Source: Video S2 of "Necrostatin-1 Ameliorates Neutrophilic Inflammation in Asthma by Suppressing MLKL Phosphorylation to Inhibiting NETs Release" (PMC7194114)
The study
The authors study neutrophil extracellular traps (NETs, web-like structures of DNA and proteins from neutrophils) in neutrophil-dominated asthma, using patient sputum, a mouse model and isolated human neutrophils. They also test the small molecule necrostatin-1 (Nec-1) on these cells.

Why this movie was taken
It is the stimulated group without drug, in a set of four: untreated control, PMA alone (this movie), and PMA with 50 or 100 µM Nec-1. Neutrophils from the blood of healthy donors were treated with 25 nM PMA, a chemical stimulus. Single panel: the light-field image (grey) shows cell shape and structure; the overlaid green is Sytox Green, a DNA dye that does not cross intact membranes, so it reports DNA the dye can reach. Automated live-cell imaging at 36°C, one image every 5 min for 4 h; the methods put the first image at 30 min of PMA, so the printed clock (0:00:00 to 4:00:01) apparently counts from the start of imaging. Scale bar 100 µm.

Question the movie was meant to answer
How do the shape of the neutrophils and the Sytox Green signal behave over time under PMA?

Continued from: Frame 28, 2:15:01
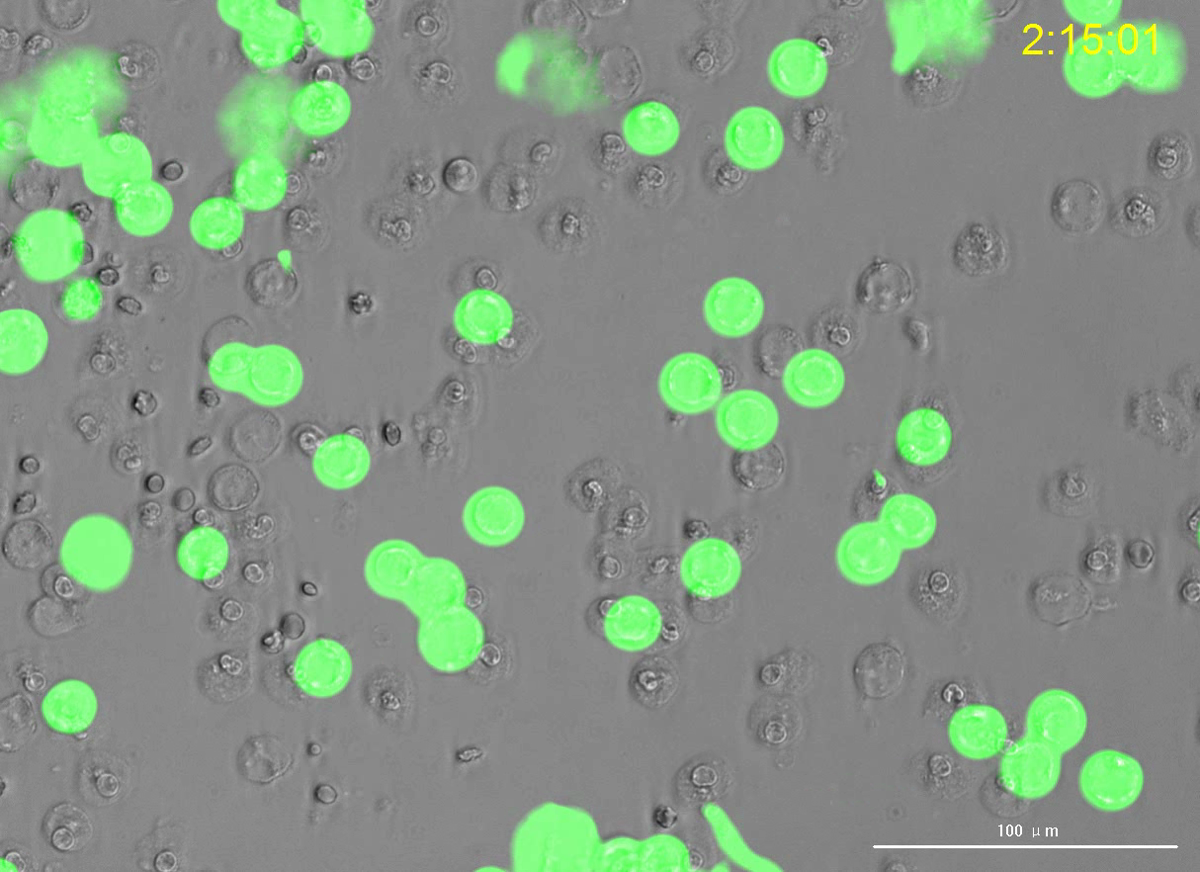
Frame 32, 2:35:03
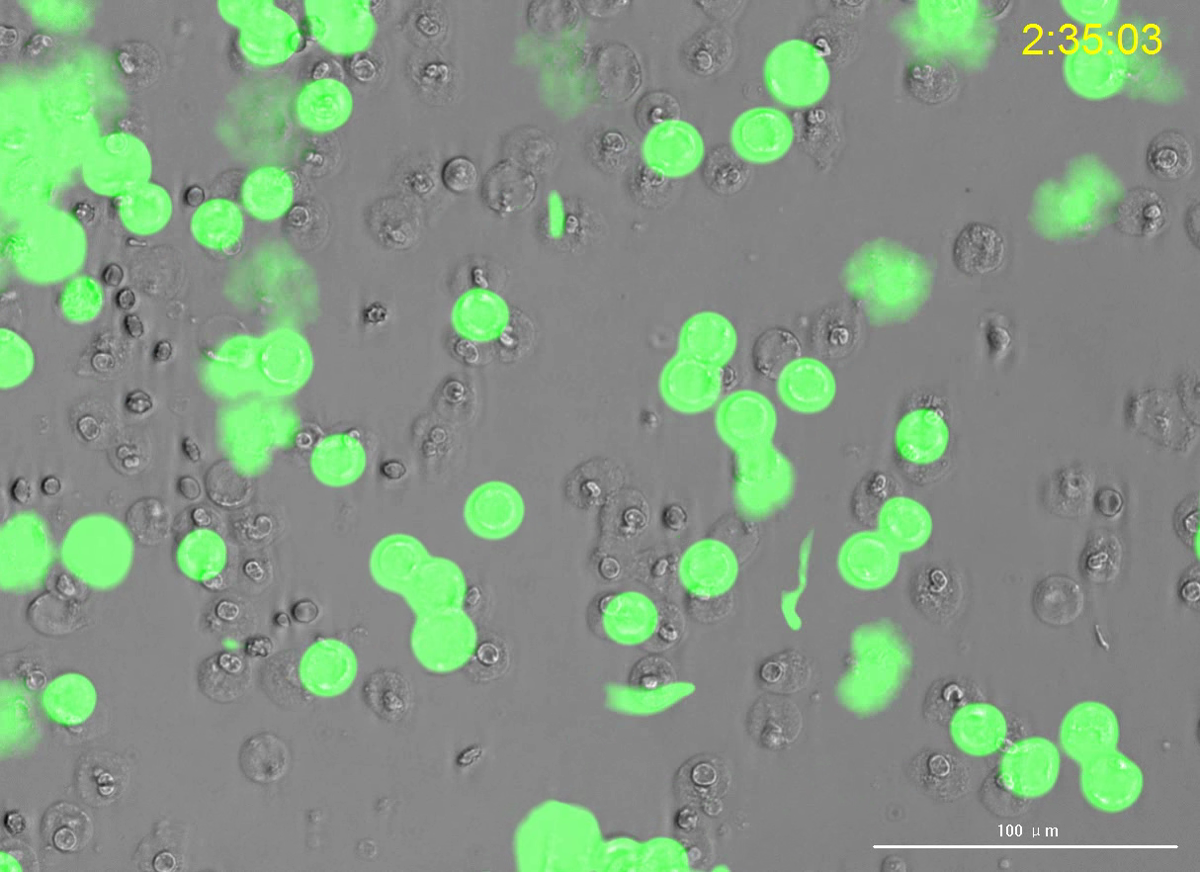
NET-like release is accelerating about 3 h into PMA: at least nine pale, dye-excluding neutrophils become Sytox clouds in 20 min, against four in the previous 30. One ruptures wholly between 2:30 and 2:35; others first show a small or faint signal for one frame, then spread to about 25–30 µm in place. This two-step sequence fits early membrane breach followed by expansion of decondensed chromatin, though lysis could still contribute.

The neutrophil that had just rounded up at 2:15 takes up patchy dye at 2:20 and is a cloud by 2:25. Two others show a Sytox crescent at one edge five minutes before their own clouds, so the fragment I called "probably caught" may instead have been a local first leak.

Clouds soon thin, one within five minutes, probably as the DNA disperses. Another irregular cell has rounded to about 17 µm, replenishing the pre-rupture pool, while many neighbours keep compact lobe-like bodies. Most of the smooth, early positive cells, now nearly stationary, form no cloud, consistent with a different, earlier death.

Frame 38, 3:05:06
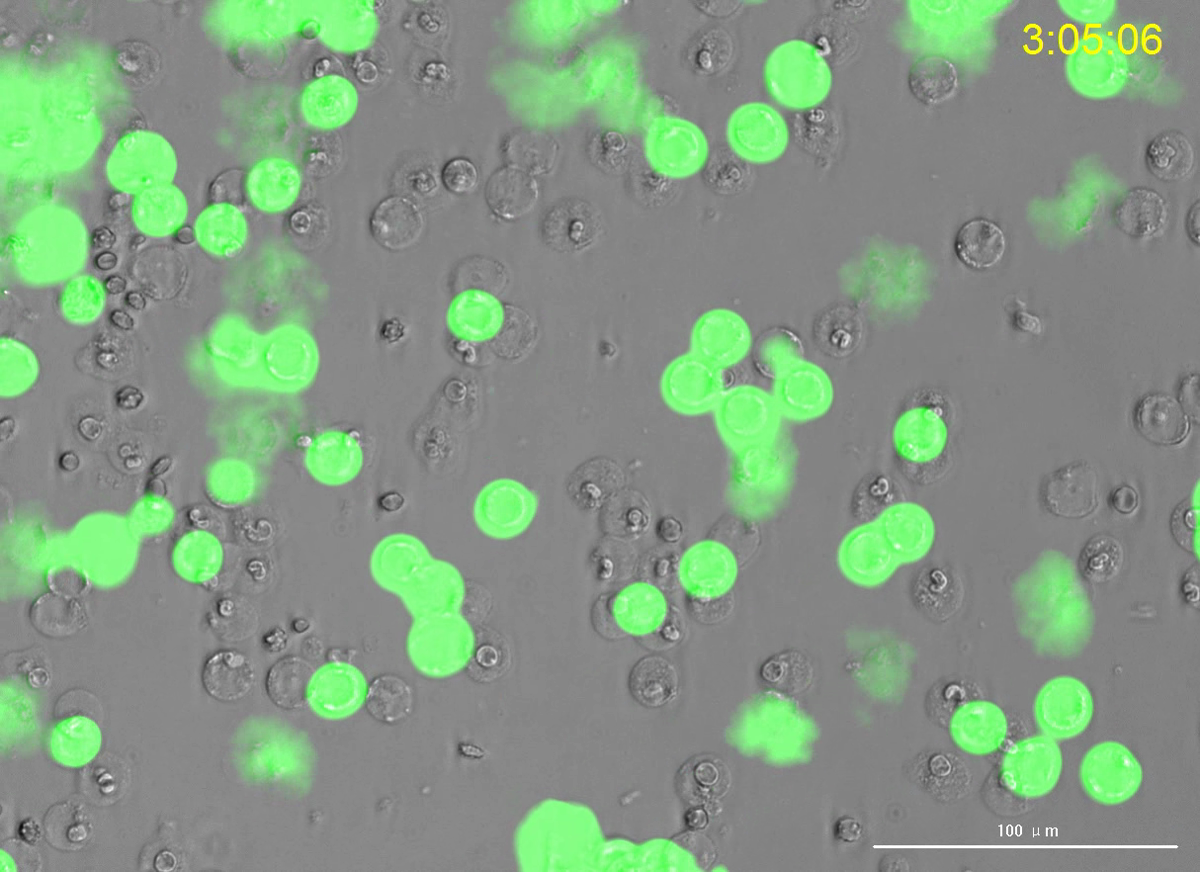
NET-like release continues among the adherent neutrophils, but the acceleration I noted has not held: I count about five new Sytox clouds in 30 min. One cell shows the sequence in place. It is granular at 2:35, becomes a clear, sharp-edged 16 µm body by 2:45 that excludes dye until 2:50, and is a ragged cloud at 2:55, reaching about 30 µm. The brief wisp on it is probably a strand that floated beside it five minutes earlier. This links the clear state to later rupture, probably of a membrane stretched by decondensed chromatin.

The delay varies and expansion is slower than breach. Another cell lost its lobed bodies by 1:45, so its membrane held for nearly an hour before dye fills a 20 µm profile at 2:40; its DNA then spreads to about 26 by 35 µm. Older clouds thin but stay put, so the DNA is probably anchored to cell remnants.

Two other adherent cells become Sytox-positive yet remain compact and smooth, one for at least 15 min, so membrane failure does not always promptly release chromatin. Several spread neighbours have rounded and cleared, and one rounded cell shows a partial Sytox signal, probably a local leak or a neighbour's DNA.

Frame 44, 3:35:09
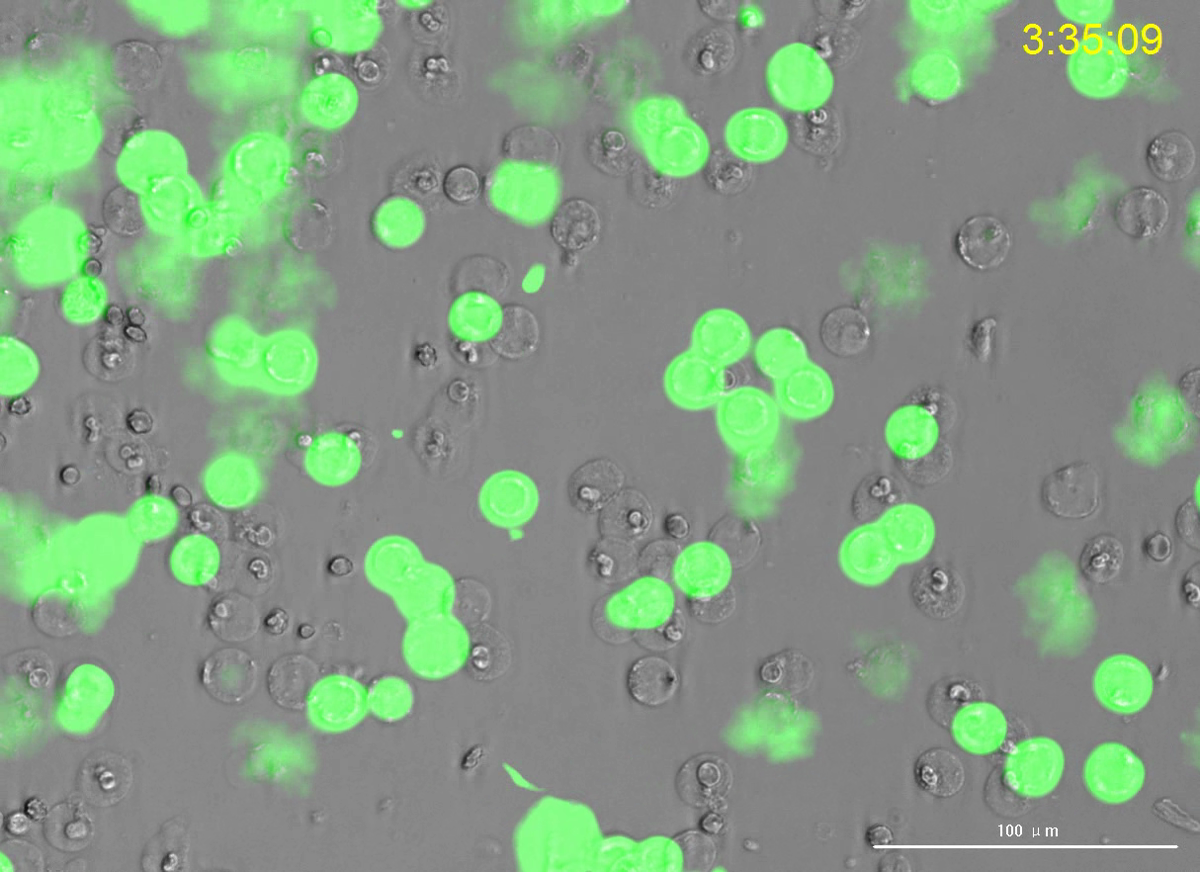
Clear, rounded neutrophils are still losing membrane integrity, but they now split into two outcomes. At least six form clouds. One does so by 3:10, and two more by 3:15, one of them between early positive cells. A neighbour follows by 3:25 and is already spreading and thinning by 3:35, and another reaches about 25 µm between 3:30 and 3:35. The sixth admits faint central dye at 3:20, brightens by 3:25 and swells past its outline, to about 23 µm, by 3:30: breach first, expansion after.

At least three others stain yet stay compact. One clear 18 µm cell shows faint central Sytox at 3:10 that brightens and widens over about 15 min, then remains smooth. This suggests slow dye entry through a small breach, probably with cortex or membrane still confining the chromatin, so the clear state does not always lead to explosive release. The central start also questions my guess that chromatin already fills such cells, although greater thickness there could contribute.

The partly stained cell at 3:05 has filled, favouring a leak. In a dye-excluding neighbour, a compact bright body becomes larger and paler between 3:20 and 3:30, probably a nucleus swelling before any breach. Several granular neighbours have rounded and cleared, so the pre-rupture pool is still being replenished.

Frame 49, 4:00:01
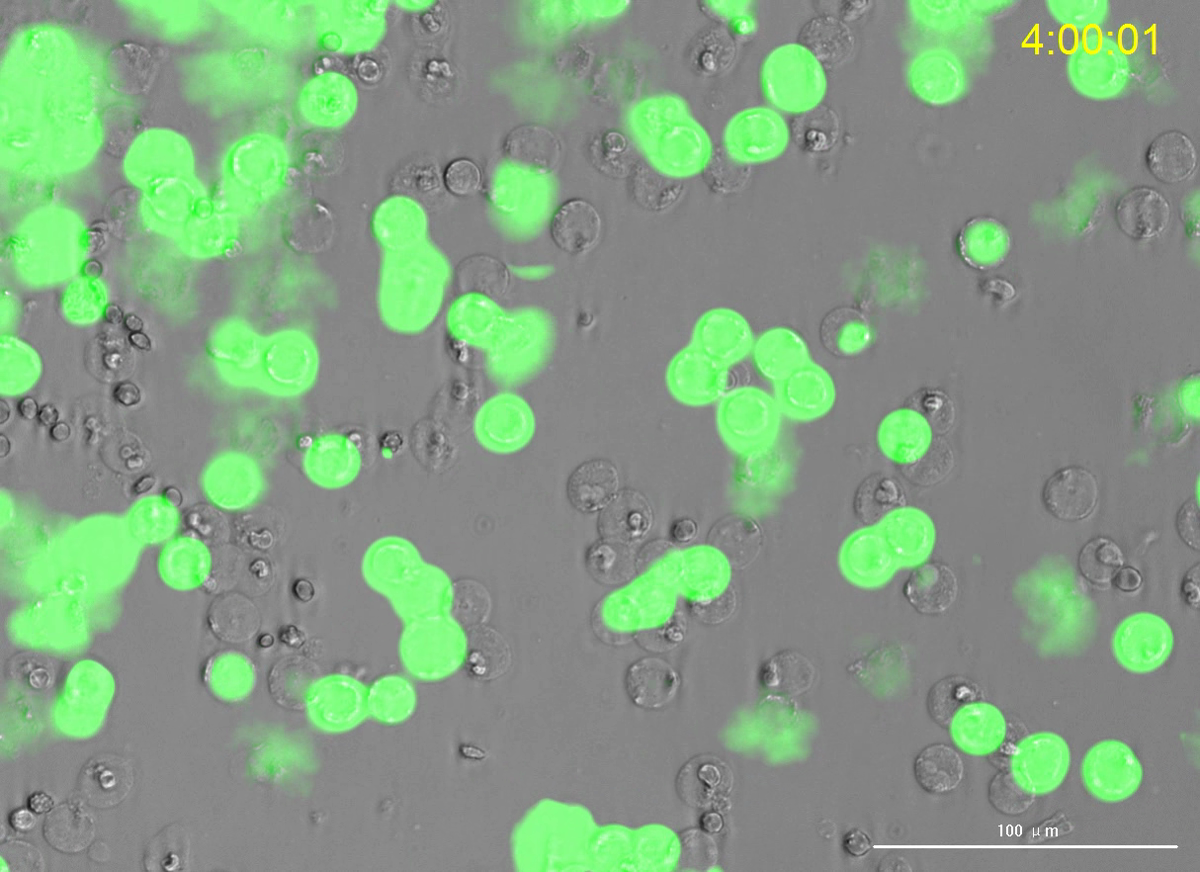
Confined staining now outnumbers clear NET-like release as the recording ends, about 4.5 h into PMA. Two rounded neutrophils admit faint central Sytox at about 3:35–3:40 and brighten over 15–20 min without bursting. In one, stained DNA lies inside an unstained granular rim, so chromatin need not fill the cell at breach. A third develops an off-centre patch that reaches about 11 µm and fills the pale, swollen body present before dye arrived, so it is probably the nucleus. A fourth, at the field edge, also brightens while staying compact.

Another clear neutrophil loses its smooth outline at 3:45 with a Sytox patch at its edge, becomes a cloud by 3:50 and keeps spreading. A second probably ruptures by 4:00. The large smooth positive body floated in and stuck to a cell, so it is not fresh release.

The cloud that formed near the field edge at 3:35 loses about half its brightness by 3:40, yet a faint patch stays there to the end, so released DNA disperses quickly but partly remains with the cell remnant. More cells have rounded and many still exclude dye: under PMA, neutrophils typically change shape first, then leak asynchronously, and only some expel DNA.

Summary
PMA activates protein kinase C. In other work, the oxidants and granule proteases that follow loosen chromatin until the nuclear envelope and plasma membrane fail. This movie shows only the shape changes and the late DNA exposure.

About forty mostly loose cells were Sytox-positive from the start. They swelled from about 16 to 19 µm in the first hour, then largely stopped drifting. The untreated control opens with two in about fifty, so early PMA-driven death is possible as well as handling damage. Adherent neutrophils excluded the dye while they flattened (to about 0:20), then many retracted (0:30–1:00) around rounded bodies that were probably nuclear lobes. Some re-spread by 1:20, so retraction was reversible. By 1:45 lobes had merged into single rings in several cells and disappeared in others, and increasing numbers became clear, smooth, rounded cells 16–20 µm wide.

One cell near the field edge first took up dye at 1:00 and swelled without bursting. The first in-place DNA cloud appeared between 1:30 and 1:35. Release peaked around 2:15–2:35, with at least nine clouds in 20 min, then slowed. Clouds typically spread to 25–30 µm and thinned. After 2:35, more cells admitted dye slowly and kept it confined. At 4:00 many neutrophils still excluded Sytox, so the response was strongly asynchronous.

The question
Under PMA, neutrophils change from ruffled or spread cells to retracted, lobed-looking ones, and many then become clear and rounded. Sytox follows the shape change, either as an abrupt diffuse cloud or as slower staining confined to the cell. The 0:00 and 0:45 frames show positive cells but no clear in-place release; 1:45 shows the first cloud and pre-rupture cells, 2:35 widespread clouds, and 4:00 clouds beside confined staining and dye-excluding cells.

The movie answers the descriptive question clearly for shape, but only partly for Sytox, because early positive cells drift and the signal saturates. The untreated control, which shows almost no Sytox and no clouds, supports PMA as the cause. This movie cannot by itself make that attribution, prove NETosis over lysis, or show what Nec-1 does.

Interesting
1. Clear, rounded neutrophils either burst into clouds or stain slowly without expelling DNA. At 4:00, two show stained DNA inside an unstained rim, and one cell held its membrane for nearly an hour after its lobes disappeared. Breach and expulsion may be separate steps, with the cortex or incomplete decondensation holding chromatin back. I am fairly sure of the two patterns, less of the cause, and confined cells may burst later. Longer imaging with a membrane-permeant DNA dye and actin and membrane markers would test this.

2. Loose DNA strands snag on and leave Sytox-positive cells, which also gather into chains. Exposed chromatin may glue dying cells into aggregates, as in sticky sputum. I am moderately sure of the capture; currents may explain the gathering. DNase under controlled flow would test it.

3. Clouds thin within minutes to tens of minutes but leave a faint patch in place. Dispersal seems likely, but digestion, bleaching or focus drift could contribute. Z-stacks, varied light exposure, nuclease inhibitors and measurement of DNA in the medium could separate these.

